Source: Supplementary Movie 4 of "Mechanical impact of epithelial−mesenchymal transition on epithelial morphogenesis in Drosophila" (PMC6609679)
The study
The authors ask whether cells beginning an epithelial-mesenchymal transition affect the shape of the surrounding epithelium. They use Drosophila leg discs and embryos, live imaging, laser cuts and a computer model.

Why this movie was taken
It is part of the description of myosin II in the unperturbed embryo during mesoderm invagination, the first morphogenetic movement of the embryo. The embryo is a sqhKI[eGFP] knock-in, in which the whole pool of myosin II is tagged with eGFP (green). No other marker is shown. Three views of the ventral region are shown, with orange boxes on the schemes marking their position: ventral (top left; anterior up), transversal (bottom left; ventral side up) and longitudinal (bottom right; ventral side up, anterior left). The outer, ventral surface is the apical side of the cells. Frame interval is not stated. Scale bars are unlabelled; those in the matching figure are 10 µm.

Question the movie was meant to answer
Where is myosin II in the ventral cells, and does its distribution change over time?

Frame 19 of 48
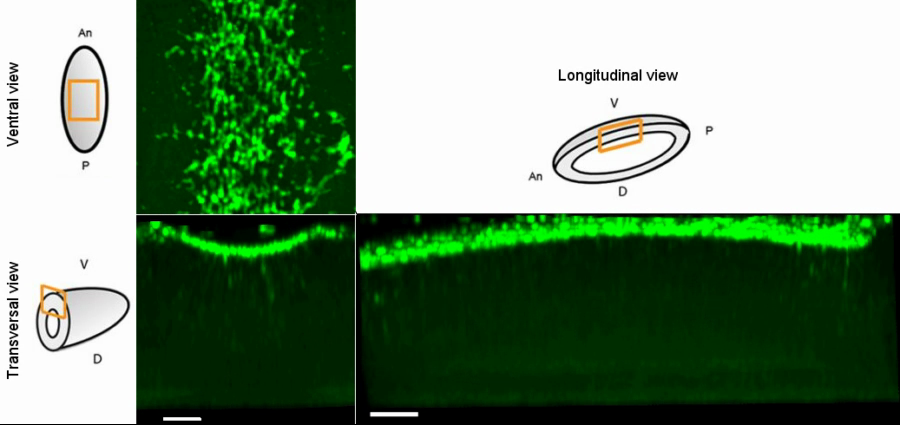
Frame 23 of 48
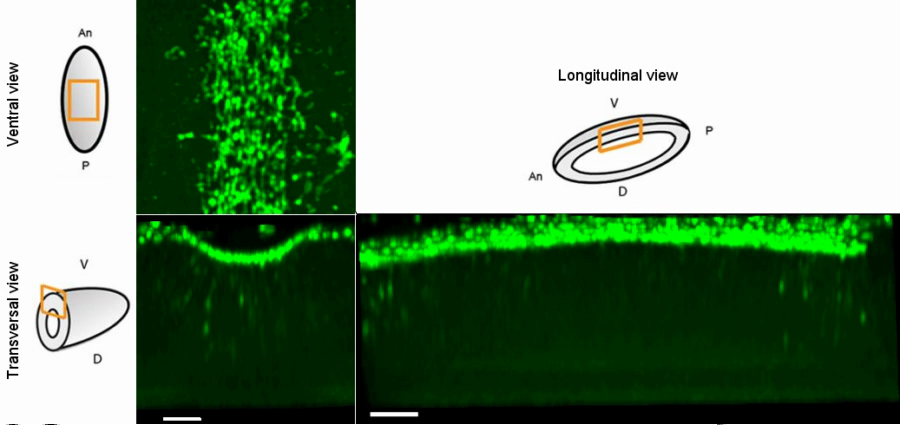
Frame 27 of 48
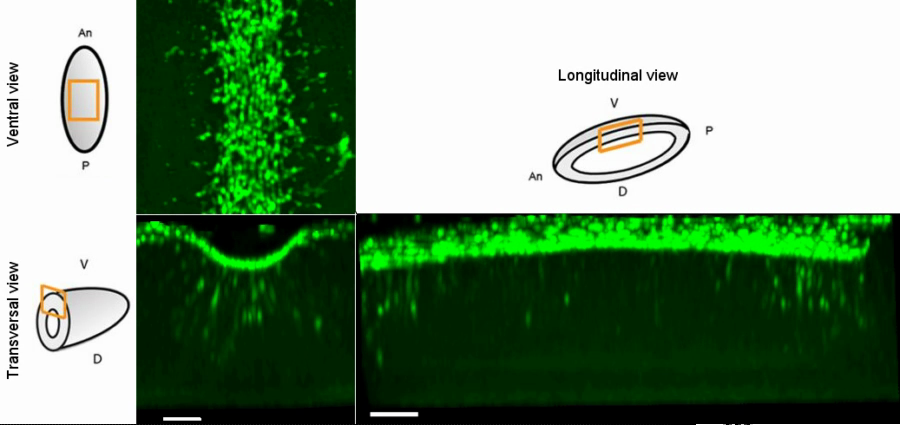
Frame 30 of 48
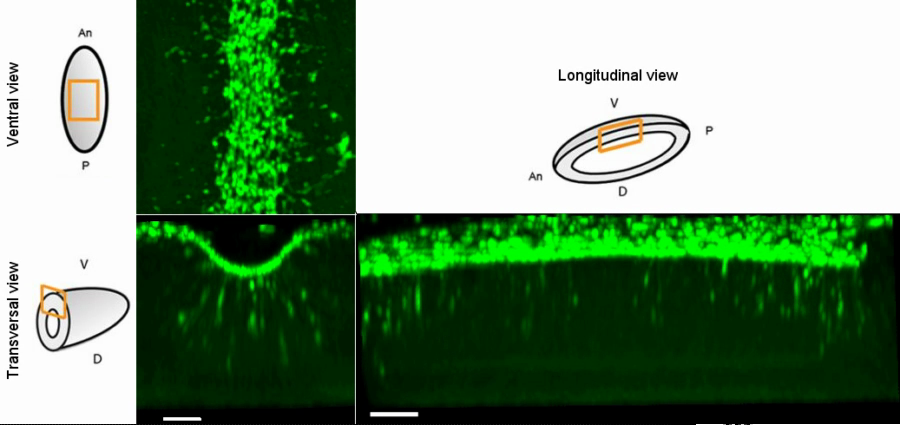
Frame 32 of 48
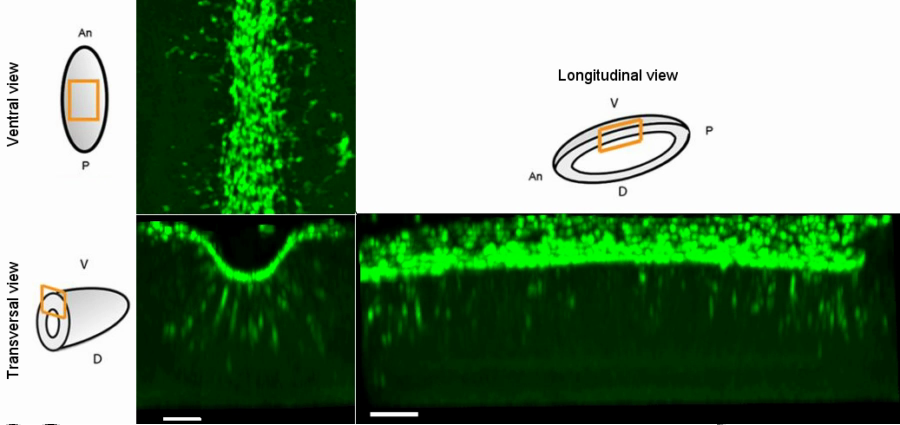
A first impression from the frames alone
Lateral myosin appears first at both ends, not where the floor is moving in most. Seen: lateral spots and streaks become clear near both ends by about frames 22-26, while the middle stays almost empty until about frames 29-31 and remains sparser. By eye, the middle of the apical layer sinks at least as much as the anterior end over frames 13-27. Known: only what the background says, namely that EMT cells may shape their neighbours. Inference: early sinking does not need a strong local lateral pool. Lateral recruitment may follow local stress, the initial curvature of the embryo or local Rho1 timing, or the pool may act more by resisting or spreading load than by pulling its own cell inward. The section may simply miss lateral cortices in the middle.

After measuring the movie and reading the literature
Side-wall myosin appears first near both view ends
In one fly embryo, the motor protein myosin II brightens along the sides of the infolding cells near both ends of the imaged window several frames before it does in the middle, although the middle is already sinking.

This rests on one embryo and one clipped view. The deciding tests, neighbouring sections, per-cell counts with a membrane marker, and further embryos, cannot be run here.

As the ventral furrow forms, myosin II first covers the cell apices and later appears as spots and streaks along the cells' sides. The first reader saw the lateral pool appear first at both ends of the longitudinal view and said this was not where the floor moved most. The first half holds; the second does not.

Over frames 19-26, 51 of 56 spot detections fall in the three end bins and 5 in the seven middle bins, with the ends ahead in 8 of 8 frames. These are repeated detections of few spots. Onset is frame 15 anteriorly, 19-22 posteriorly, and 25-29 or never between. Injected spots are recovered equally in every bin. At a lower threshold the split is 62 to 22, so the middle is sparse and faint, not empty; by frames 27-32 it is 84 to 58. The ends are those of a window probably 115 µm long, not of the mesoderm.

A missed section is not excluded, but furrow walls are well covered in the middle, and the spot-rich transverse view follows the posterior floor best. An edge effect is also possible: the anterior focus touches the cut face.

Over frames 13-27 the posterior end sinks most (22-23 px), the middle 15-19 and the anterior end 4. The anterior end had sunk before frame 13. Bins that had sunk more by frame 19 tend to gain lateral myosin sooner (rho -0.6 to -0.75), but this fades without the anterior bin, is absent within the middle, and there is no common sink at onset (14-29 px). That some stretches were simply further along the usual sequence is therefore an inference, at about 40 %.

The source says cables start sporadically, then spread along the axis. Its published longitudinal frame comes from after the middle has started. Central mid-plane cuts make the centre lag, and the authors argue that flanking regions drag it in. Fierling and colleagues describe unequal starts followed by alignment, but with the mid-embryo leading. I found no report of an axial order of lateral onset; that order, in this one embryo, is all that is left as new.

Seen: the middle sinks before bright lateral myosin is detectable there. Untested: whether it needs local lateral force. Low-resolution stills of other embryos show no clear end bias.

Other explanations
1. Clipped slab misses middle lateral cortices (about 20 %). For: clipping is not documented and no neighbouring section exists. Against: furrow-wall coverage above the floor is at least as high in the middle (62-74 %) as at the anterior end (24-64 %), though below the last posterior bin (80-85 %). The transverse view has many spots by frames 23-27; its floor course fits posterior bins best (RMS 1.1-1.2 px against 5-8 px in bins 3-5), so it need not contradict an empty middle. Its position is unmarked and that match assumes equal vertical scale, while the scale bars differ (47 and 38 px).

2. Optical or edge artefact: deconvolution at the border, debris, tilt (about 20 %). For: the anterior focus touches the cut face; pre-onset noise is highest in the last bin (3.3 against 1.8-2.6). Against: flat background (31-41), basal band visible in the middle, equal recovery of injected spots. Injection tests display and detector, not optics.

3. Sporadic onset: chance clustering in one embryo (about 15 %). For: few spots, and the paper calls first onset sporadic. Against: two separate foci persist and ends lead in 8 of 8 frames, though frames are not independent.

4. Reproducible regional pattern from curvature, AP stress or Rho1 timing (about 5-15 %). For: both ends start lower than the middle. Against: no second embryo; stills show no clear bias.

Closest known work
Nearest opened: PMC6609679 (source; opened). Same: lateral cables appear sporadically after apical constriction, and flanking regions can drag the centre. Differs: no AP timing.

PMC9187723 (Fierling 2022; passages read). Same: furrow floor starts uneven along AP and then aligns. Differs, and partly against: furrow forms first and deepest in the mid-region with uniform apical myosin, over a much larger field; no lateral-myosin order in the passages read.

PMC8896829 (passages read). Same: lateral myosin appears during apical constriction (8 embryos). Differs: cross-sections, no AP comparison.

PMC4846315 (passages read): embryo-scale mechanics; no lateral-myosin map in those passages.

PMC6276876, PMC8284804, PMC5440693: abstracts only. John and Rauzi 2021 was seen only as a citation.

Left as new: only the end-first order of bright lateral onset within one imaged window of one embryo.

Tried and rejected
- Spot depth and time matching to locate the transverse slab: correlations -0.05 to 0.6, no clear peak.
- Lateral signal against displacement at 13-27: rho 0.04.
- A common trigger depth for onset: sink at onset varies 14-29 px, rejected.
- Ventral band width as a constriction proxy: its place along the longitudinal view is unknown.
- Movies 5, 6 and 8 as replicates: no usable longitudinal view.
- First floor script failed and the first injection script returned nothing; replaced by checks.

